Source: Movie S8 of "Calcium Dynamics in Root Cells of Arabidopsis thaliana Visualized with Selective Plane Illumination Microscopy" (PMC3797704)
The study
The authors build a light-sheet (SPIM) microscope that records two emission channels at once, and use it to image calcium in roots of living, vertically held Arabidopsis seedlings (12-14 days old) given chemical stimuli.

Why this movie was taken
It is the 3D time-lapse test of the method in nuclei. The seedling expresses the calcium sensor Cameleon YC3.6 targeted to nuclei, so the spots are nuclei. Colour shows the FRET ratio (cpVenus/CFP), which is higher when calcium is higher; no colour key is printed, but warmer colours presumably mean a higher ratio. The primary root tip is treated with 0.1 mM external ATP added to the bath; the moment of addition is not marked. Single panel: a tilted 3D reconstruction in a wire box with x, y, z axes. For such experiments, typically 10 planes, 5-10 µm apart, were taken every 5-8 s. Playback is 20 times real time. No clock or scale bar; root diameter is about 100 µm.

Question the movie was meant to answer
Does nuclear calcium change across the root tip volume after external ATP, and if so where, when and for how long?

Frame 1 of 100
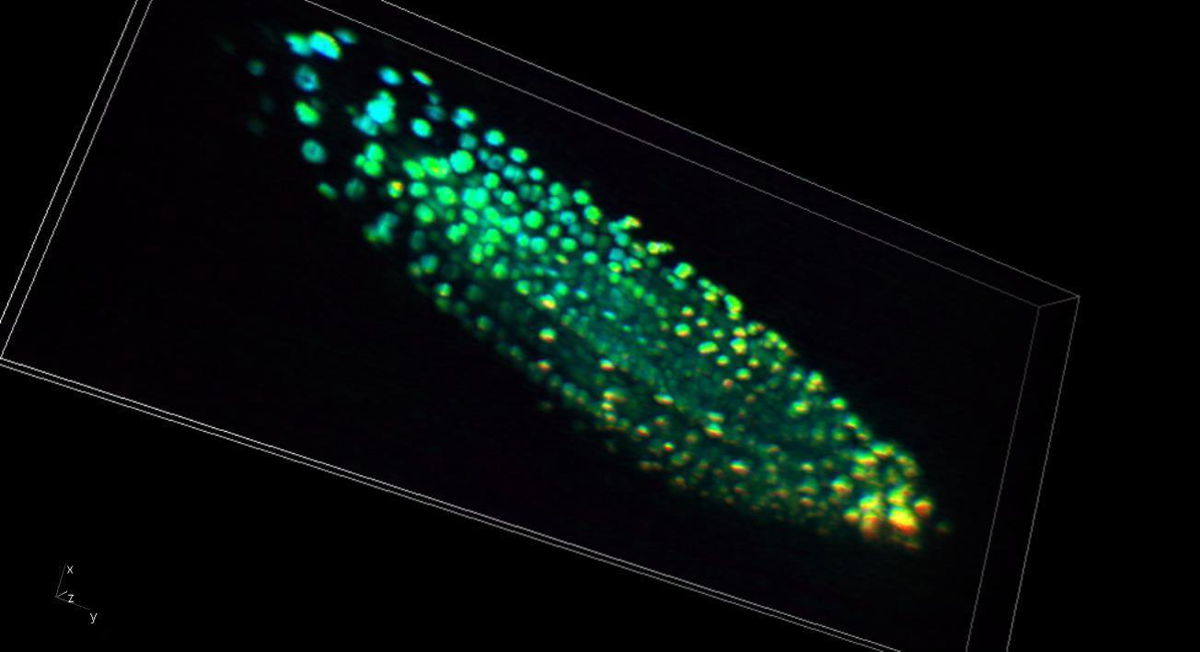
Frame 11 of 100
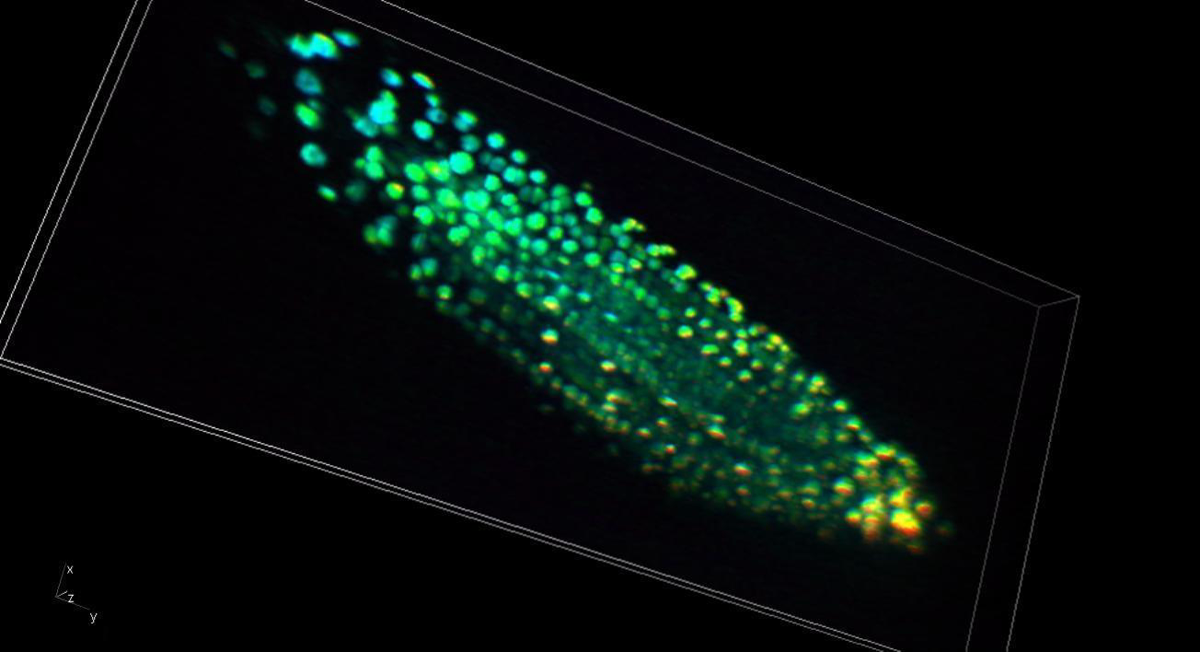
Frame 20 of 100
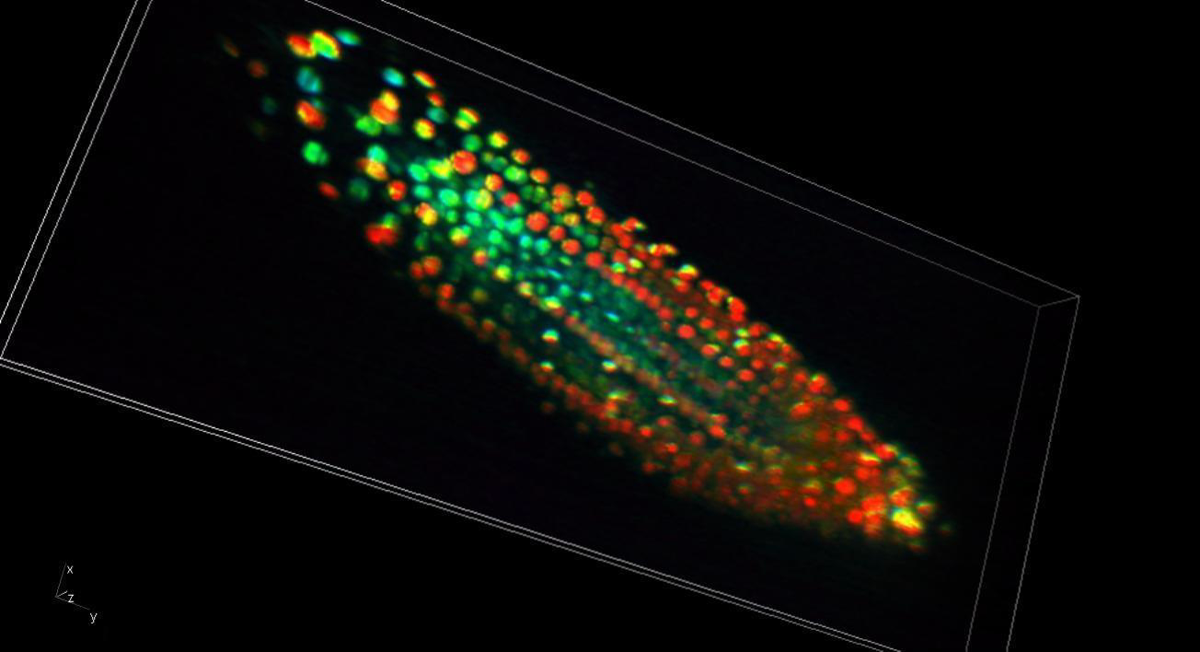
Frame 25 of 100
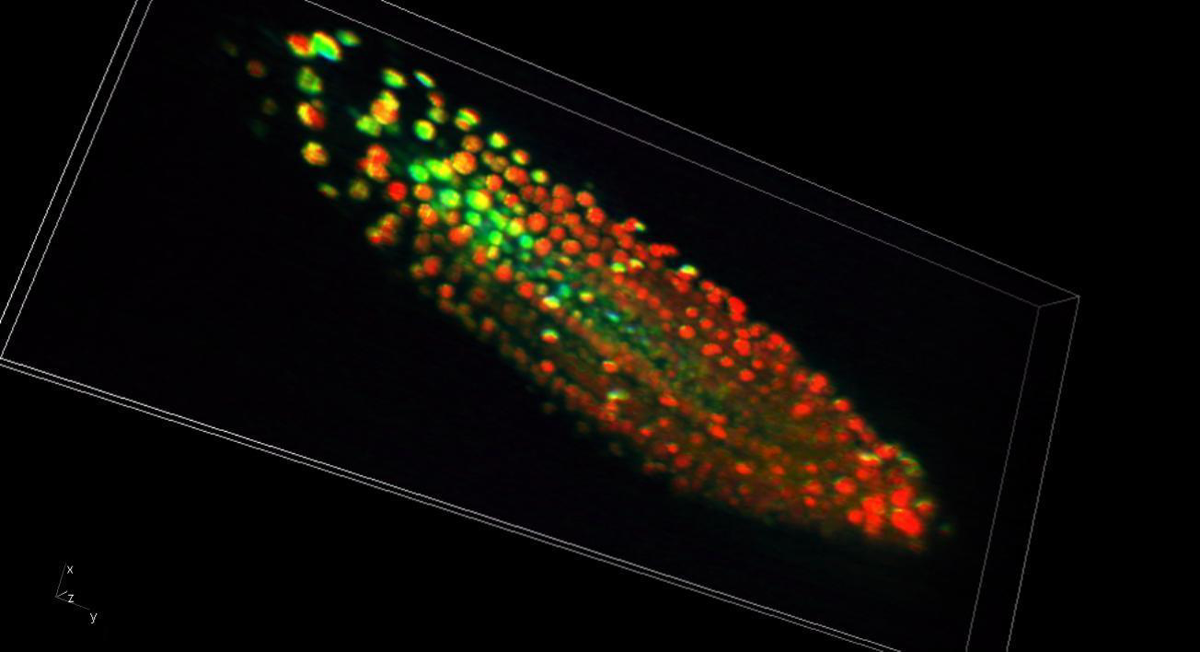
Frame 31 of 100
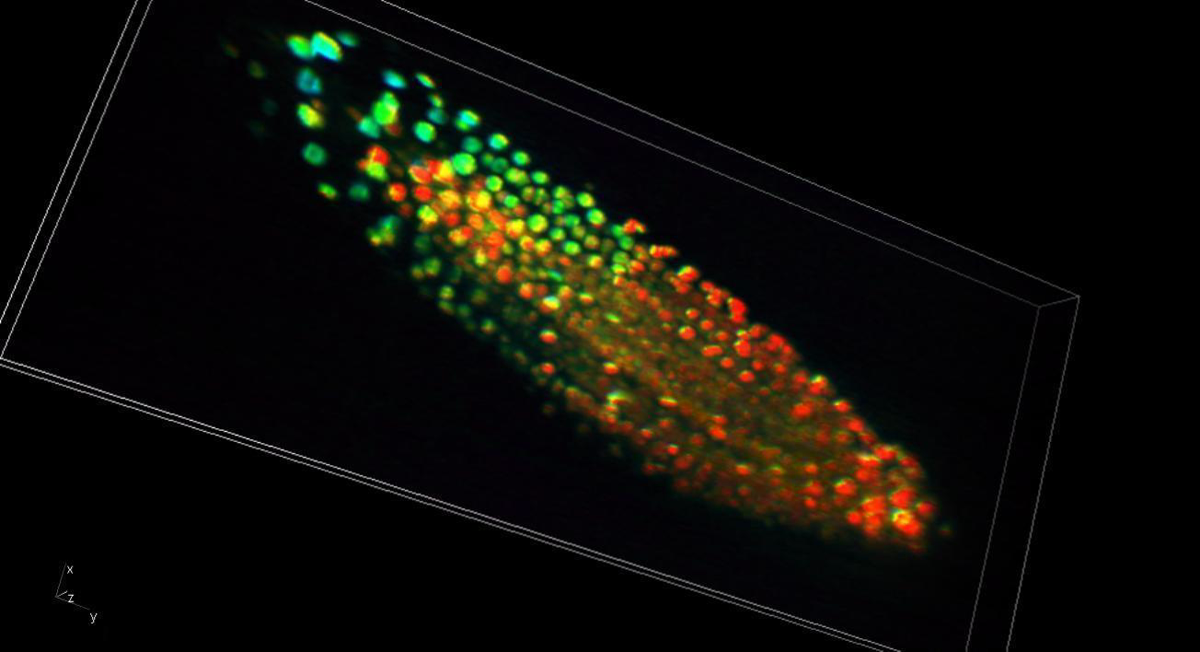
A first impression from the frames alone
A fixed border, already visible at rest, separates brief from prolonged responders. Seen: from about frame 31, outer nuclei shootward of a small group of protruding nuclei are recovered or recovering, while those group members and the nuclei tipward of them stay high or intermediate, with the border at almost the same place from frames 34 to 77. The same place divides lower from higher resting ratios at frame 1. Inference: on this flank recovery may follow tissue identity rather than a travelling front; the border could be the shootward edge of the lateral root cap or the start of the transition zone. Resting calcium set-point and response duration may therefore be linked.

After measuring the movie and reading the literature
Calcium recovery after ATP is slower near tip
In one ATP-treated root, calcium in the outer nuclei recovers first on the shoot side and last near the tip, mostly as a gradient, not across one fixed border; three protruding nuclei, possibly root-cap cells, stayed high longer than most neighbours at the same height.

What the main claim lacks comes first: there is no cell-type marker, no raw channel data and no second nuclear 3D root, so tissue identity and cause are untested.

The reader saw a place on one flank where shootward nuclei recover from ATP while tipward nuclei stay high, and where resting colour also changes. I tracked nuclei through the 46 unique volumes behind the 100 frames, correcting a 10-pixel drift, and measured each response against its own baseline.

The axial contrast is real in this root. Near the tip outer nuclei stay above half-maximum for about 40-45 frames; beyond 550 pixels, 6-8 on the upper flank. Position and duration correlate at -0.88 (60 upper nuclei) and -0.85 (53 lower). S5 epidermis shows the same direction, with 9 of 14 tipward nuclei lasting over 31 s against 9-15 s shootward. The cytosolic movie S9 does not show it once each region is scaled to its own peak.

It is not a fixed line. The upper half-recovery point moves from 520 to 370 pixels from the tip between frames 29 and 45, pauses near 350-360, then continues. A step fits worse than a line there. The lower flank is closer to the claim: resting colour steps at 361 pixels, recovery pauses nearby, and a step beats a line, though a narrow sigmoid is best.

Three of three protruding upper-flank nuclei at 375-450 pixels lasted 27-54 frames; eleven of twelve others at that height lasted 11-21.5, one 36. They were also warmer at rest, cores included. Shape and position suggest the shootward end of the lateral root cap, and figure S1 shows such nuclei with high resting ratio. That is inference, from a group chosen after being noticed. The one usable outer nucleus in S5 did not outlast its neighbours. Red saturation alone can lengthen warm nuclei about 1.5-fold, and channel misregistration adds warm fringes.

Resting level adds little to position: pooled -0.19, p=0.04, and -0.13, not significant, without the protruding nuclei. It remains strong between 330 and 470 pixels (-0.63), where two layers may mix. In S5 the sign reverses.

The paper reports cap-first onset and heterogeneous nuclei but no recovery by position; figure 5 shows the pattern unmeasured. The nearest paper opened, PMC6943698, gives an apical cap and meristem response and a receptor that declines shootward. What is left as new is single-nucleus timing and a three-nucleus contrast: a new case of a known kind.

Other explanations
1. One fixed tissue border for rest and duration (reader). For: lower-flank rest step at s=361, pauses at 350-360 on both flanks, lower duration sigmoid narrow and a step beats a line there. Against: upper duration step loses to a line and sigmoid; no upper rest step (329.6 versus line 325.1); contour moves 150 px before pausing. 0.2.

2. Resting set-point linked to duration. For: raw rho -0.74 upper, -0.64 lower; with position removed pooled -0.19 (p=0.036, n=123); at s 330-470 still -0.63 (n=32) and at 470-700 -0.34 (p=0.04, n=37). Against: each flank alone -0.18 (p=0.16) and -0.24 (p=0.08); -0.13 (p=0.17) without four protruding nuclei; +0.10 (n.s.) at s 150-330. In S5 the outer file reverses: higher resting signal shootward with shorter duration (single-plane optics may cause it). 0.1.

3. Display artefact. Red clipping makes identical relative transients 1.5-1.6 times longer at hue 110 than at 170 (simulation, a check, assumed linear hue-ratio map). For the layer contrast (1.6-3.2 fold over the other nuclei's median 16.8) this could explain a large part, especially the weakest nucleus; for the 6-fold axial range it cannot. Misregistration is real (red shifted in y 1.2-1.8 px on flank and shoot, 3.6-4.6 px at tip) and adds warm fringes to small nuclei. Contributes 0.8; sole cause of axial gradient 0.1; sole cause of layer contrast 0.35.

4. ATP arrival front. Rise medians on the upper flank are 17.7-19.9 for s 200-650 (first tracks) while recovery spans tens of frames. Arrival alone 0.1; slow clearance near the surface not testable.

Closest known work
Nearest: PMC6943698 (passages opened). Apical Ca rise to eATP with significant lateral root cap and meristem contribution, then sub-apical; DORN1/P2K1-GFP in epidermis declines from transition to mature zone. Same: zonal basis for an axial gradient. Differs: cytosol, zone ROIs; note its apex recovered within 180 s when ATP was applied there.
PMC10286661 (passages opened): eATP at apex gives a rise without recovery to baseline there and smaller transient sub-apical rises; cytosolic GCaMP3, mm scale, 1 mM.
PMC7503278 (passages opened): cell-type GCaMP3 lines, similarities and differences to ATP; the five types listed do not include lateral root cap.
PMC3797704 (source, read): same data, no recovery-by-position analysis.
PMC10112680, PMC5835324: search openings only, not opened. Rincon-Zachary et al. 2010, cited in PMC6943698, not opened, likeliest place for prior zone-specific ATP kinetics.
Left as new: single-nucleus recovery time against position in one root, and a three-nucleus same-height layer contrast.

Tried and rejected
First tracker lagged the 10 px drift; frames in a check exposed it, and durations from checks were replaced by a check. With the first tracks the rest-duration link given position was -0.04 upper and 0.00 lower; re-tracking raised it to -0.18 and -0.24, so it is weak, not shown absent.
Silhouette distance as layer proxy failed because the wire box contaminated the edge.
S5: fixed ROIs gave false residuals; local tracking used. Outermost nucleus (565,386) fades below baseline and was discarded. The other, (647,384), lasted 29 s versus 21, 42, 41 s in adjacent epidermal nuclei: against the layer reading. Two S5 tracks (723,357 and 736,354) converge on one nucleus.
S4 (L-Glu): 3-16 s in the 19 flank nuclei below y 380, no prolonged tipward zone; outer nuclei (560,385) and (641,382) 9 and 14 s versus neighbours 6.5 and 16 s: again no consistent layer difference; baselines drift down.
S9 (cytosol): resting hue smoothly graded, 133 at tip to 179 shootward, no step; two peaks; normalised recovery not faster shootward. No cell identity. Both speak against a general border or gradient.

